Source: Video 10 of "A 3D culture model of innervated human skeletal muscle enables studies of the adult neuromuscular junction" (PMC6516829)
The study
The authors grow human muscle progenitors in a fibrin/Geltrex gel held between two anchors, so that they form a strip of muscle fibers, with or without stem cell-derived motor neurons. They study the acetylcholine receptors and nerve-muscle contacts. These receptors contain a gamma subunit in the embryonic form and an epsilon subunit in the adult form.

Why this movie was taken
It tests Waglerin-1 (WTX), a peptide that binds and blocks the epsilon subunit, on 3D muscle cultured alone, without motor neurons, for two weeks. The muscle cells express the calcium sensor GCaMP6 (green, brighter when calcium rises) from a muscle-specific promoter. Single-panel epifluorescence; clips are shown one after another: acetylcholine (10 µM) on Day 14, then acetylcholine (10 µM) again after WTX (1 µM). Labels name the treatment. Methods for such recordings: 4X, 12 frames per second, 37°C, WTX added 10 min before stimulation. No clock or scale bar is visible in the frames checked; playback speed and exact cut points are uncertain.

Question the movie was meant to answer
How does the calcium signal of the muscle fibers respond to acetylcholine, and does WTX pre-treatment alter that response or not?

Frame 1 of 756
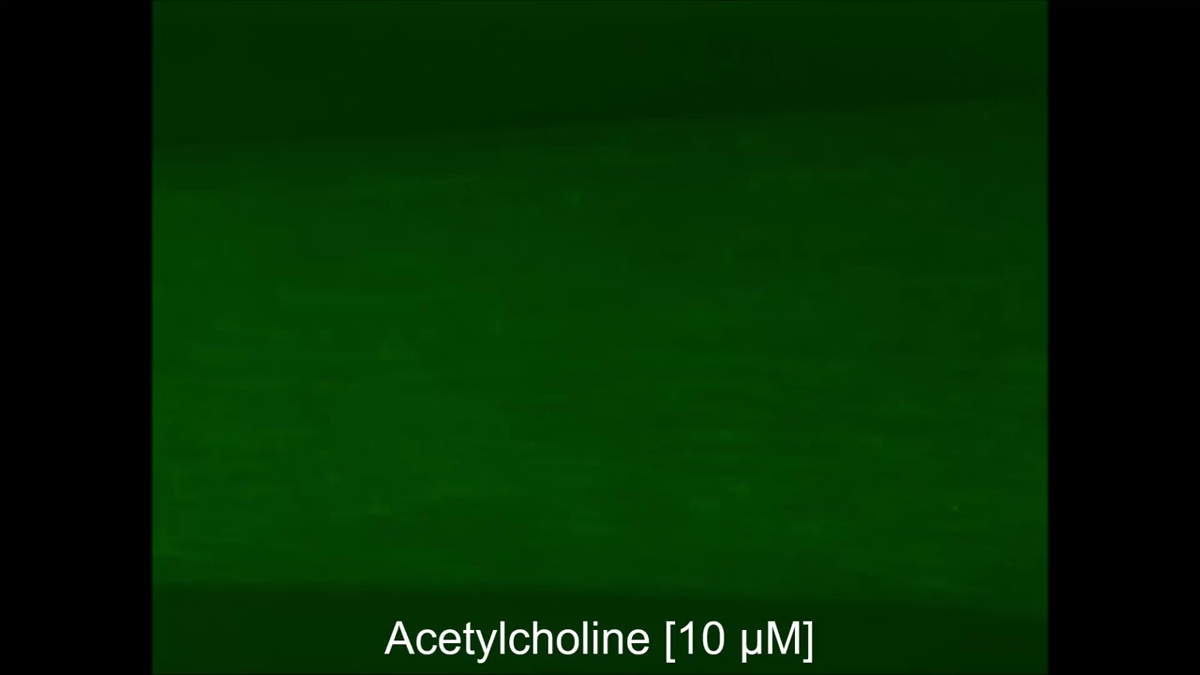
The muscle strip is at rest: GCaMP6 gives only a faint, fairly even signal across the tissue, so cytosolic calcium is low and no fiber stands out as active. Although the label already names acetylcholine, the drug has probably not yet reached the fibers. Faint streaks run along the strip between its two edges, as expected of multinucleated fibers that fused from progenitors and aligned under tension between the anchors.

With no motor neurons, these fibers receive no synaptic input, so bath-applied acetylcholine must stand in for the nerve. In skeletal muscle generally, acetylcholine opens pentameric receptor channels, the cation influx depolarizes the membrane, and sodium channels can then fire an action potential. Voltage sensors in the membrane open ryanodine receptors, and calcium leaves the sarcoplasmic reticulum to drive contraction. GCaMP6 therefore reports receptor activation several steps downstream, and a bright response need not require every receptor.

The experiment asks which receptors carry this response. Uninnervated muscle typically relies on the embryonic, gamma-containing form, which WTX should spare; a fall after WTX would instead point to functional epsilon-containing receptors. This first clip supplies the untreated response, and the dim resting signal is its baseline.

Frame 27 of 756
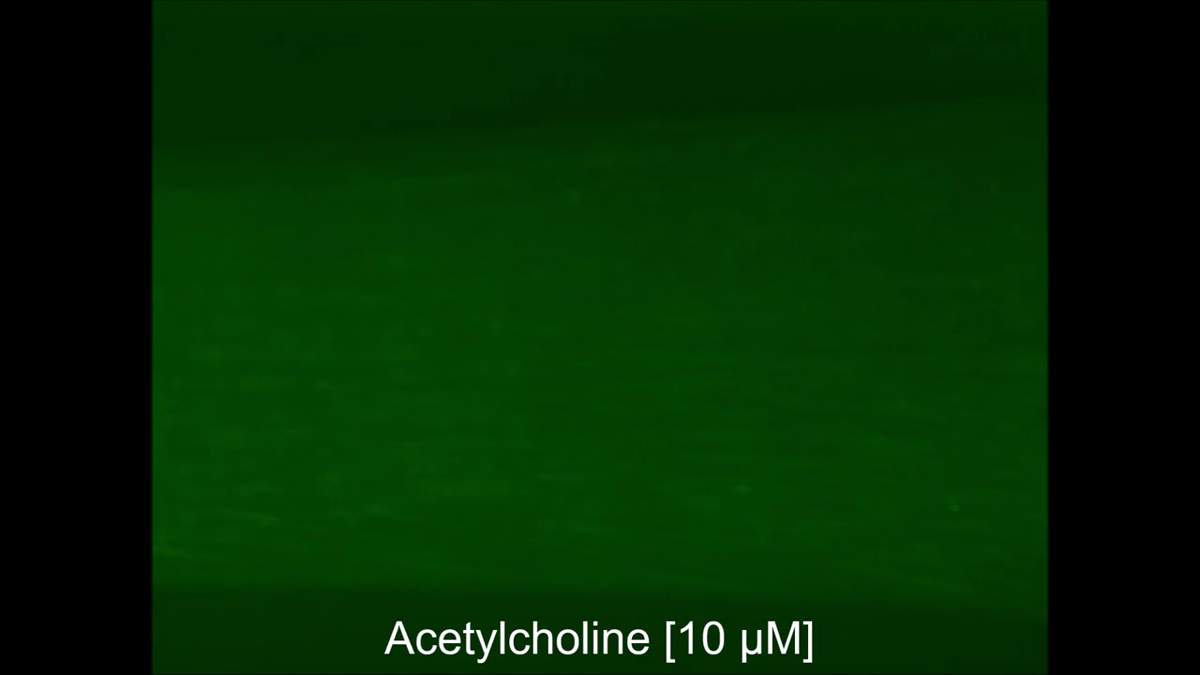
The muscle fibers stay at rest: the GCaMP6 signal remains low and even along the strip, and the small flecks that come and go are no larger than the flicker between neighbouring frames. The edges of the strip also hold their position, so there is no visible contraction either. Acetylcholine has therefore probably still not reached the receptors in an effective dose.

This quiet stretch makes the baseline more useful. Cultured muscle fibers can twitch spontaneously, but none does so detectably here. A strong, tissue-wide rise later in this clip could then be attributed more confidently to the added acetylcholine than to ongoing activity. The resting signal cannot show which receptor subunits are present, because closed receptors leave cytosolic calcium unchanged whether they carry gamma or epsilon.

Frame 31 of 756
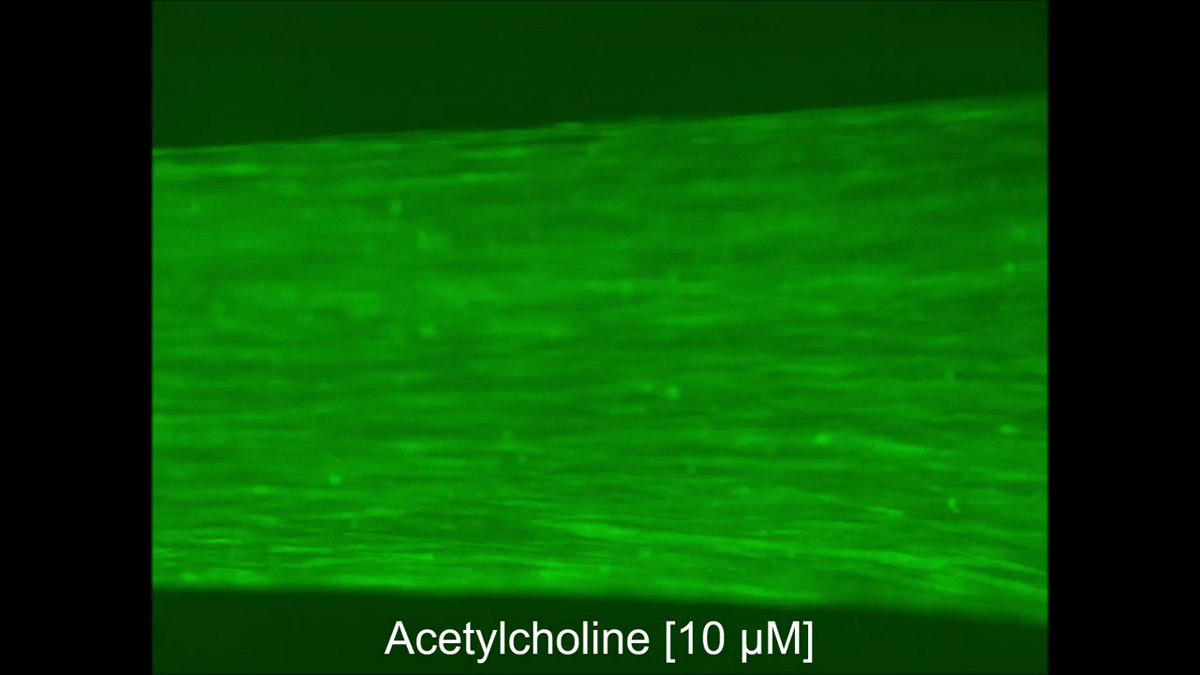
The muscle fibers now respond together: cytosolic calcium climbs along the whole visible strip. GCaMP6 jumps within one frame, then brightens further by the current frame, while the surrounding bath brightens far less. This supports the earlier reading that acetylcholine had not yet reached an effective dose.

Many fibers therefore probably carry functional acetylcholine receptors without ever having met a motor neuron. No wave front crosses the strip at this frame rate. Mature fibers are generally not electrically coupled, so the near-synchrony suggests that the drug reached many at once; action potentials would then spread excitation along each fiber, even from a few receptor patches. A clip cut or a mechanical jolt at drug addition could also contribute to so abrupt a step.

Some fibers, especially near one edge, are brighter, perhaps through more calcium, more GCaMP6 or better focus. The strip's outline barely moves, so contraction is not clear. Gamma or epsilon receptors could each produce this rise.

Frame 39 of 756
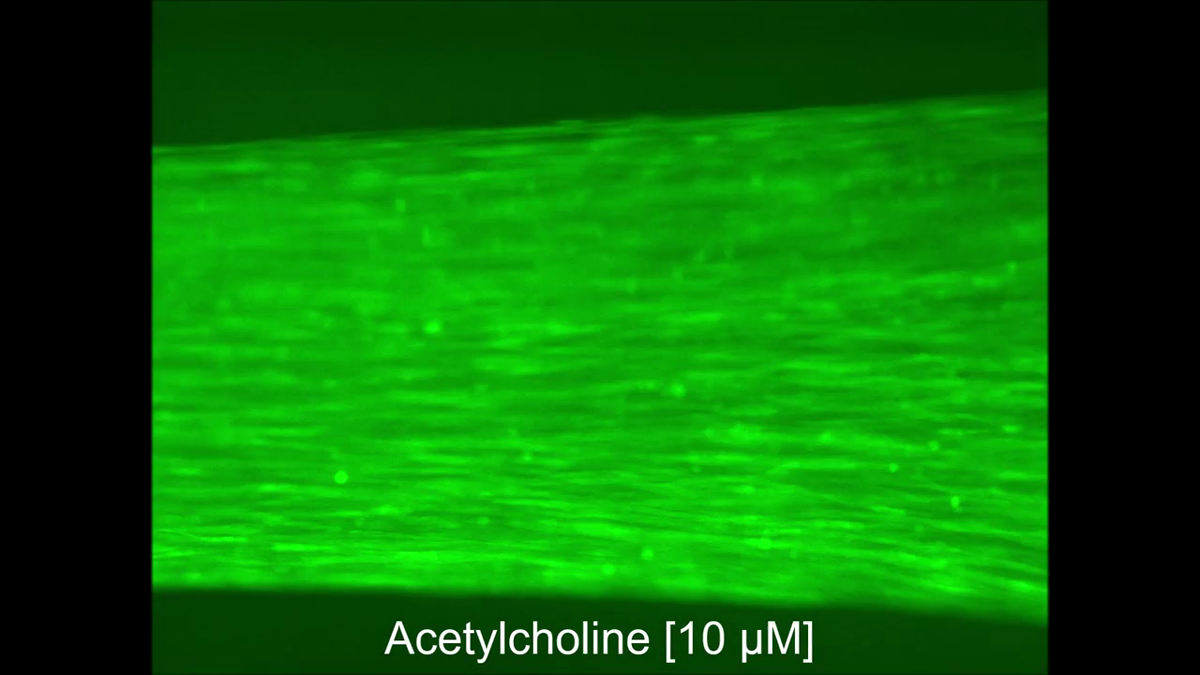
The fibers are still gaining calcium, and they now appear to contract. GCaMP6 brightens by roughly a third across the whole strip while the bath barely changes, so a clip cut is a poor explanation for the response. The hold at the start is a repeated video frame, not a pause in calcium release. Acetylcholine probably keeps opening receptors while it stays in the bath, so repeated action potentials could release calcium faster than SERCA pumps return it to the sarcoplasmic reticulum. Drug still soaking into the strip and slow GCaMP6 kinetics could also stretch the rise.

Small round bodies and fibers shift along the fiber axis, about three times as far at one end of the field as at the other. This uneven shift, equal to somewhat under 1% compression of the tissue in view, suggests slight shortening rather than drift alone, so calcium is probably reaching troponin and engaging the myofilaments. Fixed anchors would keep the shortening small. The untreated response is strong, but its receptor subtype remains unresolved.

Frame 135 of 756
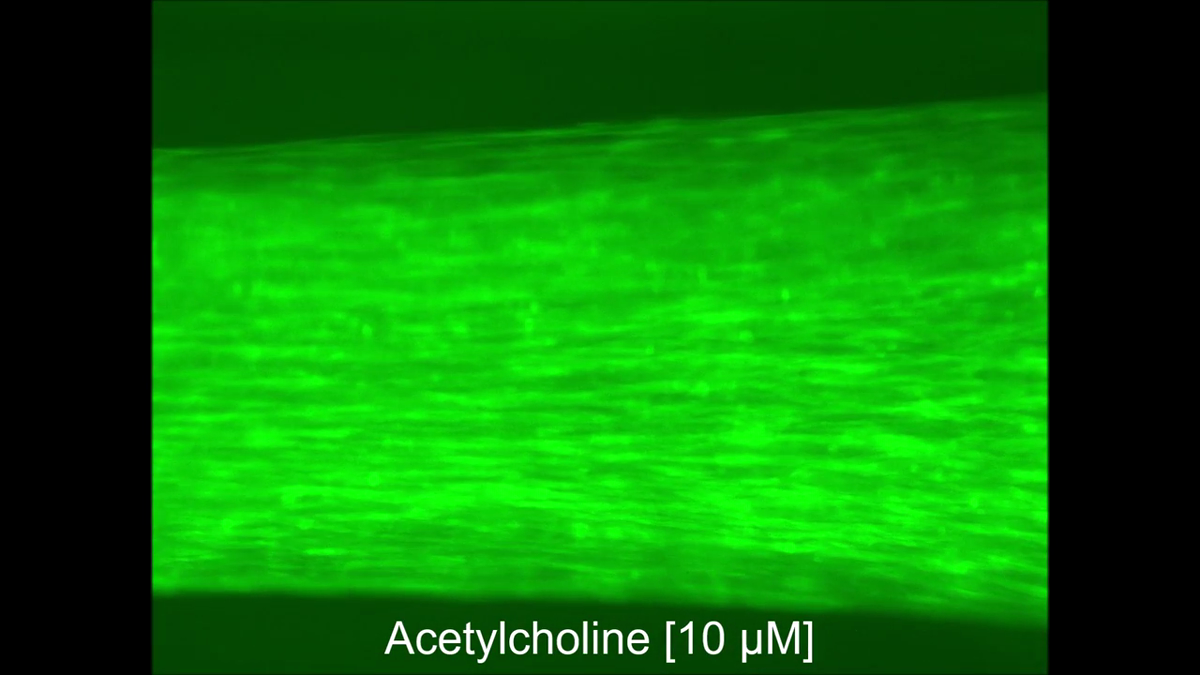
The fibers reach the peak of their response and then begin to recover. GCaMP6 climbs quickly at first, levels off midway with the brightest fibers near saturation (so the true peak may be hidden), then falls modestly, leaving calcium well above rest. The embedded bodies support contraction: they travel along the fiber axis as calcium rises, slow near the plateau, then drift back slightly as it falls, suggesting that the myofilaments are starting to relax.

The decline probably means that SERCA uptake now exceeds release. Receptor desensitization, sodium-channel inactivation under sustained depolarization, or acetylcholine breakdown by cholinesterase could each reduce the drive, and this recording cannot separate them. Tissue along both margins dims relative to the interior, perhaps because surface fibers met the drug first and desensitized earlier, though thinner or defocused edges could contribute.

The untreated muscle thus gives a strong, prolonged response for comparison with WTX, but saturation could mask a modest difference in peak.

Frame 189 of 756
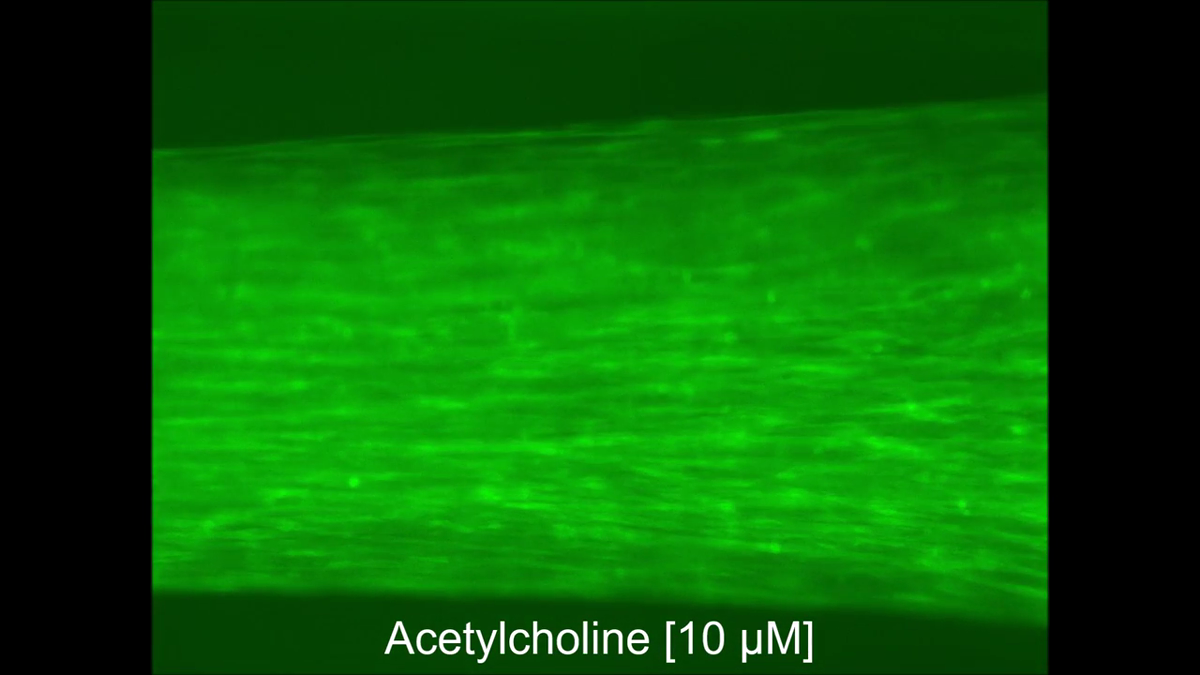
The fibers keep clearing calcium from the cytosol, and the recovery that began before this interval now dominates. GCaMP6 dims smoothly across the whole strip and ends well below the plateau but still above rest. The decline takes much longer than the initial jump, and no fiber visibly flashes again on the way down. Such a shared, graded fall fits waning excitation in all fibers while SERCA returns calcium to the sarcoplasmic reticulum. If acetylcholine is still in the bath, receptor desensitization or sodium-channel inactivation probably limits the drive. Bleaching could contribute, but is unlikely to explain the whole rise and fall.

The fibers and embedded bodies slide back along the fiber axis, about 40% farther at one end of the field than at the other, so the tissue between them stretches as calcium falls. This supports re-lengthening, with some movement of the whole tissue added to it. The clearest round body seems to stay bright while the fibers fade, but its signal is saturated early in the interval, so this does not show that it clears calcium more slowly. Recovery this orderly suggests the fibers remain viable, but does not reveal the receptor subtype.

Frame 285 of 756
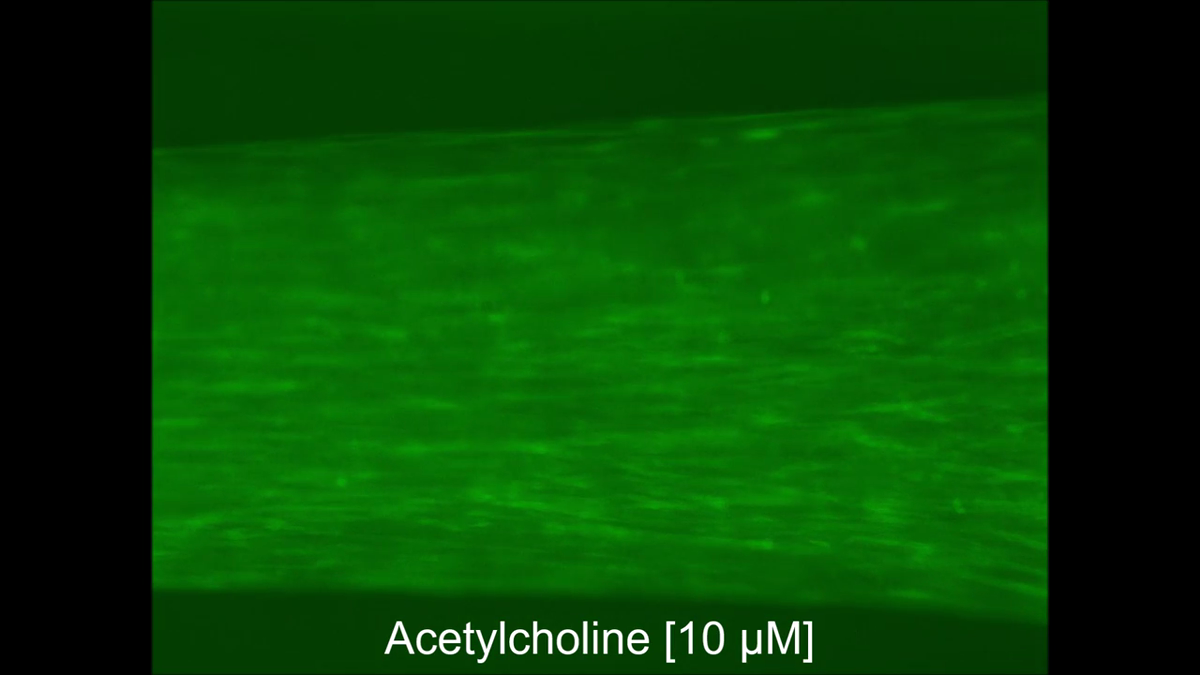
The fibers have cleared most of their calcium and are relaxing back toward rest. GCaMP6 falls quickly early in the interval and then more slowly, leaving a dim, streaky signal that still keeps about three tenths of the rise above baseline. A slowing fall is expected if release has largely stopped, because SERCA pumps less as cytosolic calcium drops. Weak lingering release or GCaMP6's nonlinear calcium response could also shape this tail. No fiber visibly fires again, so any acetylcholine still present no longer drives new firing that can be seen, probably because of receptor or sodium-channel inactivation.

The embedded bodies move about twice as far along the fiber axis at one end of the field as at the other. This uneven shift favors re-lengthening of the fibers over whole-tissue drift, strengthening the relaxation reading. The round bodies fade together with their neighbors. The untreated response is thus large and mostly reversed.

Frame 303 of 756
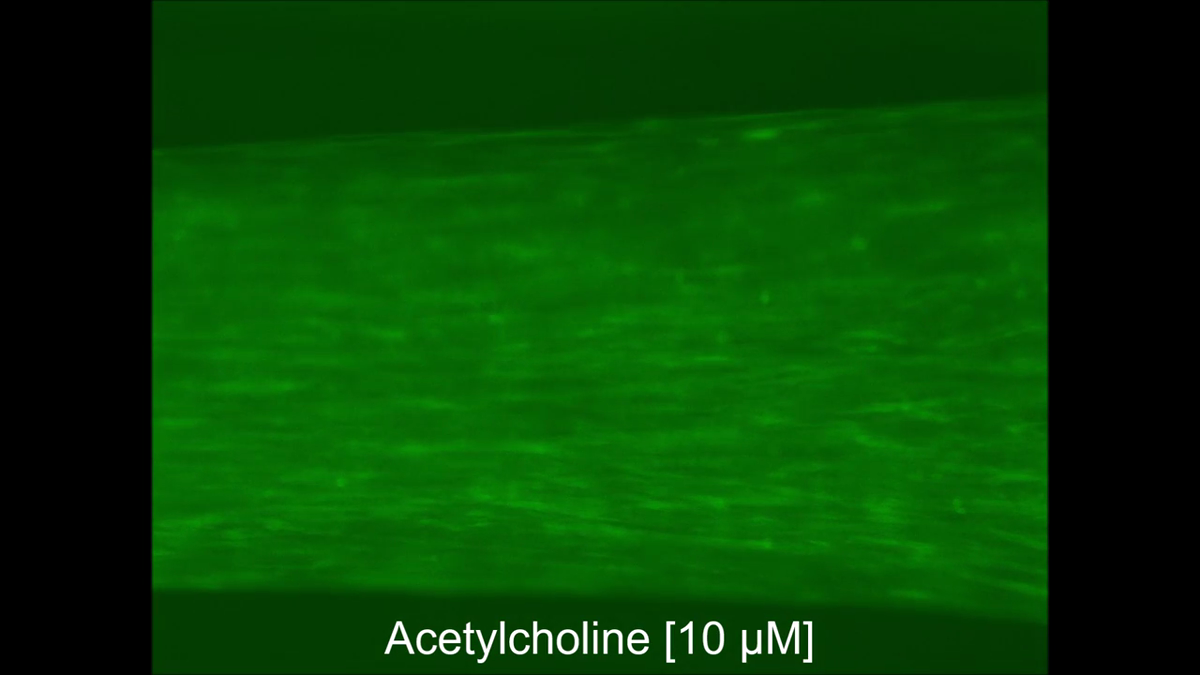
The fibers are in a slow part of their recovery: GCaMP6 dims only slightly but across the whole strip, and no fiber fires again. About a quarter of the rise above baseline is still present, so SERCA is probably still removing calcium that remains in the cytosol, although slow bleaching could add a similar faint decline.

The embedded bodies now hold their positions along the fiber axis, so any remaining re-lengthening is too small to see. Movement has thus stopped while the calcium signal still drifts down. This order would be expected if cytosolic calcium has dropped below the level at which troponin engages the myofilaments, while GCaMP6 can still report an excess above rest. Tension held by the anchors could also hide weak residual force.

The continuing fall shows that the fibers can bring calcium down after a strong stimulus, which matters if this same tissue is challenged again after WTX, although the return to rest is not yet complete.

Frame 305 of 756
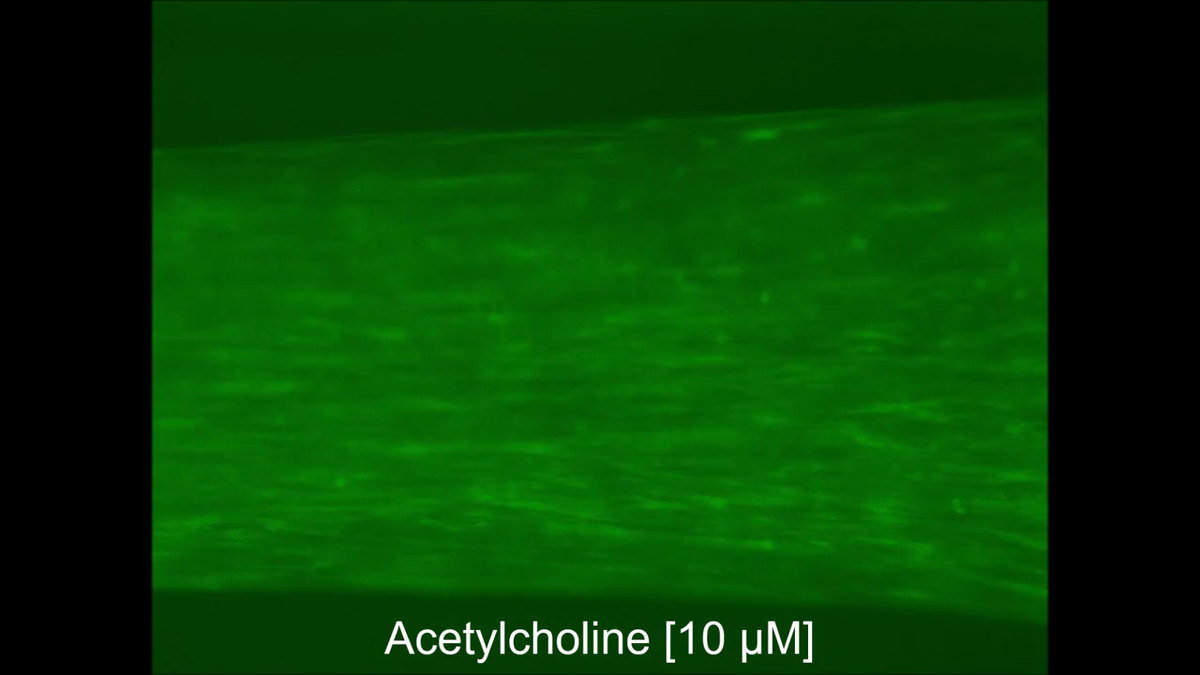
The fibers continue their recovery with less calcium than just before: GCaMP6 falls in one step, several times the usual change between frames, along the whole strip. No fiber fires, and the embedded bodies and strip margins hold their positions. So abrupt a fall in all fibers at once, within a decline that is otherwise smooth, is most simply a short stretch of recording left out, although a small change in exposure is possible. It should not be read as a burst of SERCA uptake.

On that reading SERCA kept removing released calcium during the missing time, and about a quarter of the rise above baseline remains. The fibers are quiet, with no sign of spontaneous twitching after the strong stimulus. Quiet fibers cannot show whether their receptors have recovered from any desensitization. That matters for the next challenge, because a weaker response after WTX could reflect incomplete recovery as well as block of epsilon-containing receptors, if the same tissue is used.

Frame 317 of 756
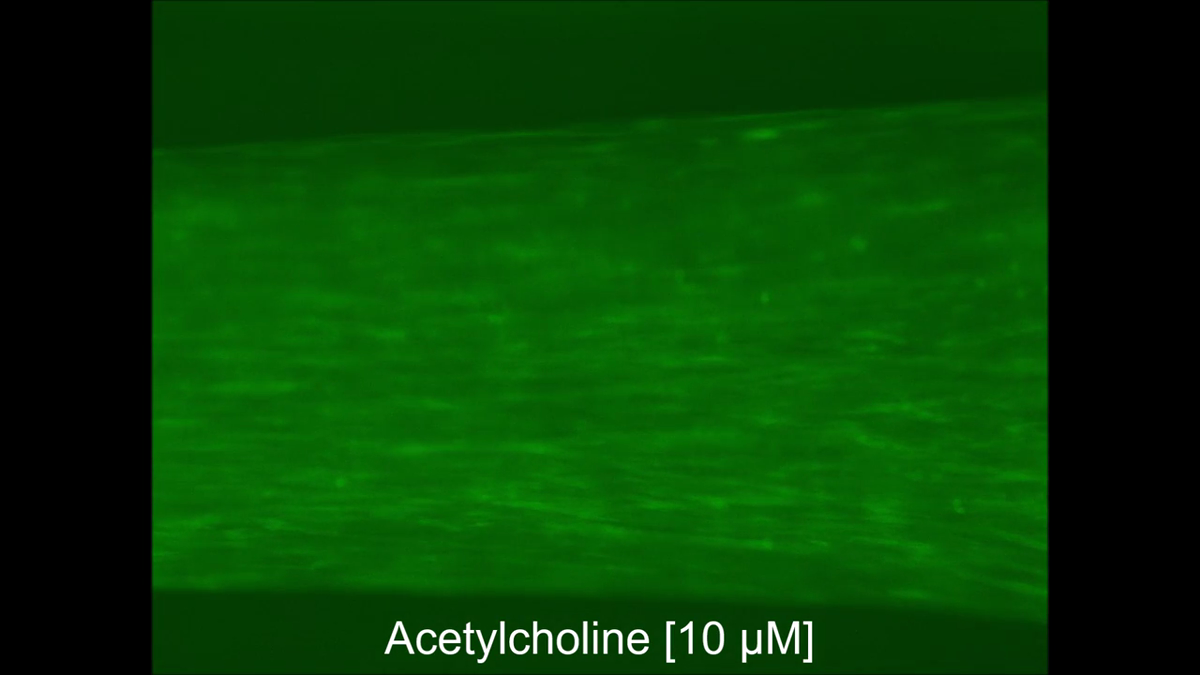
The fibers stay quiet and relaxed while they slowly lower their calcium. GCaMP6 dims very slightly across the strip, no fiber fires, and the embedded bodies keep their places along the fiber axis. Nearly a quarter of the rise above baseline remains, so calcium is low but not yet at its resting level. The remaining decline is probably the tail of SERCA uptake, although bleaching could look the same at this scale.

There is no rebound or spontaneous twitching after the strong response. If acetylcholine is still in the bath, the fibers no longer fire visibly to it, which keeps receptor desensitization or sodium-channel inactivation as likely reasons. A washout or cholinesterase activity would leave the fibers equally quiet, so this stretch cannot separate these possibilities, nor say whether gamma or epsilon receptors carried the response.

